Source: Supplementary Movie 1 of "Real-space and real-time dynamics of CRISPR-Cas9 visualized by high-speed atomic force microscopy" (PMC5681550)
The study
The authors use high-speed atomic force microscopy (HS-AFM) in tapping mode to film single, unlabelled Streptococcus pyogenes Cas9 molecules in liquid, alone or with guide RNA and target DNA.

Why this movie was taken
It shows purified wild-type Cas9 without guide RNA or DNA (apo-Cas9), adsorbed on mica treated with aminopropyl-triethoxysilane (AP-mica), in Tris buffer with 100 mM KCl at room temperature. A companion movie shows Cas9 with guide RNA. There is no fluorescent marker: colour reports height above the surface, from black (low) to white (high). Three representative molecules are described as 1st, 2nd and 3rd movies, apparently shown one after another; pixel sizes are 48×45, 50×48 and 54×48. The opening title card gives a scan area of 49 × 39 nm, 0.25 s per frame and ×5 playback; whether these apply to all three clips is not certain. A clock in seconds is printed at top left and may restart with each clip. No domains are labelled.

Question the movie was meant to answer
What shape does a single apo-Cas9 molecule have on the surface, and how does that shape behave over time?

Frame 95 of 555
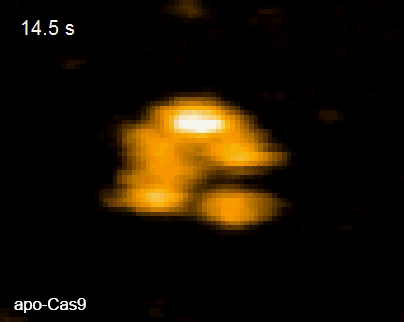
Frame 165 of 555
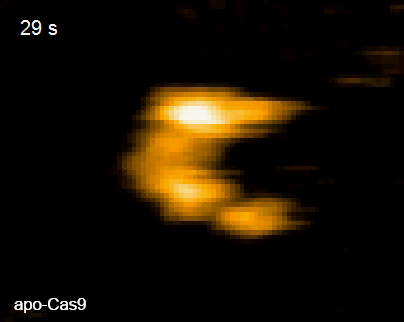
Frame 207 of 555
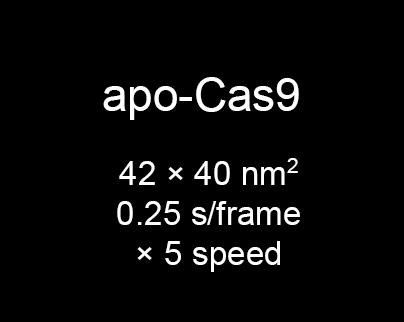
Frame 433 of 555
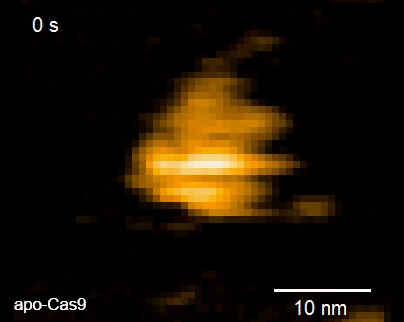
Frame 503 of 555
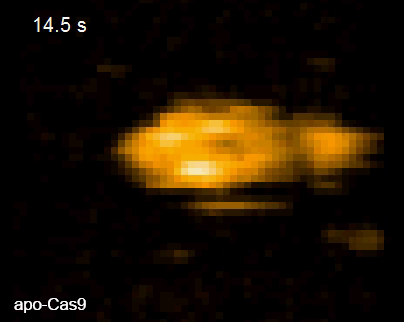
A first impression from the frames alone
The lobe's gap may be too long for the known HNH linkers. Seen in earlier notes: the lobe lies apart across gaps of up to about 7 nm with no visible bridge, then rejoins the same end. Established: the two HNH linkers of S. pyogenes Cas9 are each roughly 13 to 16 residues, and a fully stretched chain spans about 0.36 nm per residue, so about 5 to 6 nm. Tip broadening usually narrows visible gaps, so the real separation could be larger. Inference: if the lobe belongs to this protein and is HNH, part of a domain or the linker ends must unravel reversibly. Otherwise it is another domain, a larger group of domains, or a separate fragment. The gap length thus offers a rough way to test domain identity without labels.

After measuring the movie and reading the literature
Lobe-to-body gap cannot identify the Cas9 domain
In one guide-free Cas9 molecule a small lobe is displayed apart from the body in 11 of 12 distinct frames of the cited window. The dark gap is only about 0 to 3 nm at low brightness cut-offs in clean frames, so it does not show that the gap is too long for the known linkers.

The tests that would settle this question cannot be run on the movie: calibrated gap length needs raw heights and tip shape, and identifying the lobe needs a deleted or labelled domain. What could be measured does not support the stated 7 nm gap.

Cas9 without its guide RNA is flexible on a surface, as the source paper says. In one of the three molecules filmed, a small lobe stands apart from the body in 11 of 12 distinct frames of the cited window at a middle brightness contour, and in 9 of 12 at a low one. It rejoins and parts again later. The first reader asked whether the gap exceeds what the two short HNH linkers can span.

The gap depends on where the edge is drawn. In frame 301 it runs from 0.2 to 4.4 nm across five contours, in frame 299 from 1.7 to 6.2 nm. Values near 7 nm need a high contour, a streaked frame or a piece at the image edge. In 9 of 19 separated frames, lobe and body are within a pixel at the lowest displayed level. A bridge is neither shown nor excluded: 0.24 against 0.18 nm in controls.

The probe tip acts the other way, hiding about 3.4-4 nm of gap if its radius is 2 nm and about 6 nm if 4 nm (simulation). The true gap may be 5-7 nm, or 8-10 nm with the blunter tip. Linker reach is about 5 nm, or about 6.5 nm if L2 spans residues 906-923. The ranges overlap, so the test cannot decide.

I favour a tethered part of the same molecule (about 60%). The lobe lies on one side in 43 of 63 detections, most others being a neighbour entering from the lower right. Several results weaken this. On merging, the body gains only about half the lobe's volume; it is larger in 29 of 40 transitions at one contour but 23 of 35, not significant, at another. Apex distances of 10-19 nm look long. A separate particle remains possible (about 25%).

The long separation is absent in guide-bound Cas9 (0 of 329 frames at the low contour; 3 of 329 at the middle one, all under 2 nm), and the other two apo molecules separate by at most about 3 nm. Movie 3 was not counted.

The authors told reviewers that domains are hard to assign in apo-Cas9, and an HNH-deletion control was requested but not done. Inferring linker length from AFM distance is established. What remains new is one unreported detail of a reported flexibility. Its cause is untested.

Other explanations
1) Separate particle (fragment, second protein or debris), about 25%. FOR: no bridge shown; incomplete volume gain on merging; another object does approach from the lower right and others from the bottom edge. AGAINST: repeated return to one side. Not excluded; no gel or mass data.
2) Mainly a display or scan effect, about 15%. FOR: gap width changes by about 3-5 nm between contours; lobe and body are scanned on different lines; streaks in 293. AGAINST: a gap persists at every contour in 299-300 and 356-359.
3) HNH with fraying or unravelling linker ends, about 12% (within the 60%). FOR: tip-corrected gaps could exceed 5 nm. AGAINST: nothing identifies HNH, L2 can be counted longer, and no unfolding is seen.
4) Another domain or group (REC parts or PI), about 35% (within the 60%). FOR: the authors attribute apo flexibility to REC1-3. AGAINST: unlabelled; lobe volume is about 18% of the total, but tip widening inflates small objects.

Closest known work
Nearest: PMC5681550 (source, opened), same protein and same flexibility; new here is only the contour-dependent gap measurement of one lobe and the check against linker reach.
PMC9776203 (opened): HS-AFM review of dumbbell proteins, with R2D = D - H1/2 - H2/2 and R2D = 1.16 N^0.517 nm; same logic of inferring linker residues from distance, but for visible linkers and not Cas9.
PMC5680257 (opened): L2 as residues 906-923 with helix-to-loop change, DNA bound; sets the linker reach.
PMC11791316 (opened): smFRET of apo-Cas9 exchanging between two conformations; no detached domain in the passages read.
PMC5097132 (opened): inactive apo-Cas9 conformation; no domain separation in the passages read.
PMC4605321 (opened): AFM of Cas9-guide on DNA; no apo lobe separation in the passages read.
PMC8476515 (abstract only): domain-deleted Cas9 proteins, possible controls.

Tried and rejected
1) One gap number: rejected, shifts by several nm with contour. 2) Bridge search: 0.24 against 0.18 nm, inconclusive, no positive control. 3) Maxima of 9.6-15 nm and 11.5-13 nm: rejected as edge objects or noise. 4) Domain identity from volume: rejected, tip inflation and approximate height scale. 5) Apex distance: limited, the chosen body peak jumps between subdomains (10-19 nm). 6) Clip 1 gaps of 10-16 nm: small specks, gone with stricter detection (maximum 3.0 nm). 7) My earlier 4 of 75 frames in Movie 2 clip 3: not reproduced when edge objects and very small pieces are excluded (0 of 76). 8) Volume drop when no lobe is seen: kept only as weak support, since those frames were picked for lacking a lobe. 9) Body gain on merging: 29 of 40 at one contour, 23 of 35 (not significant) at the other.

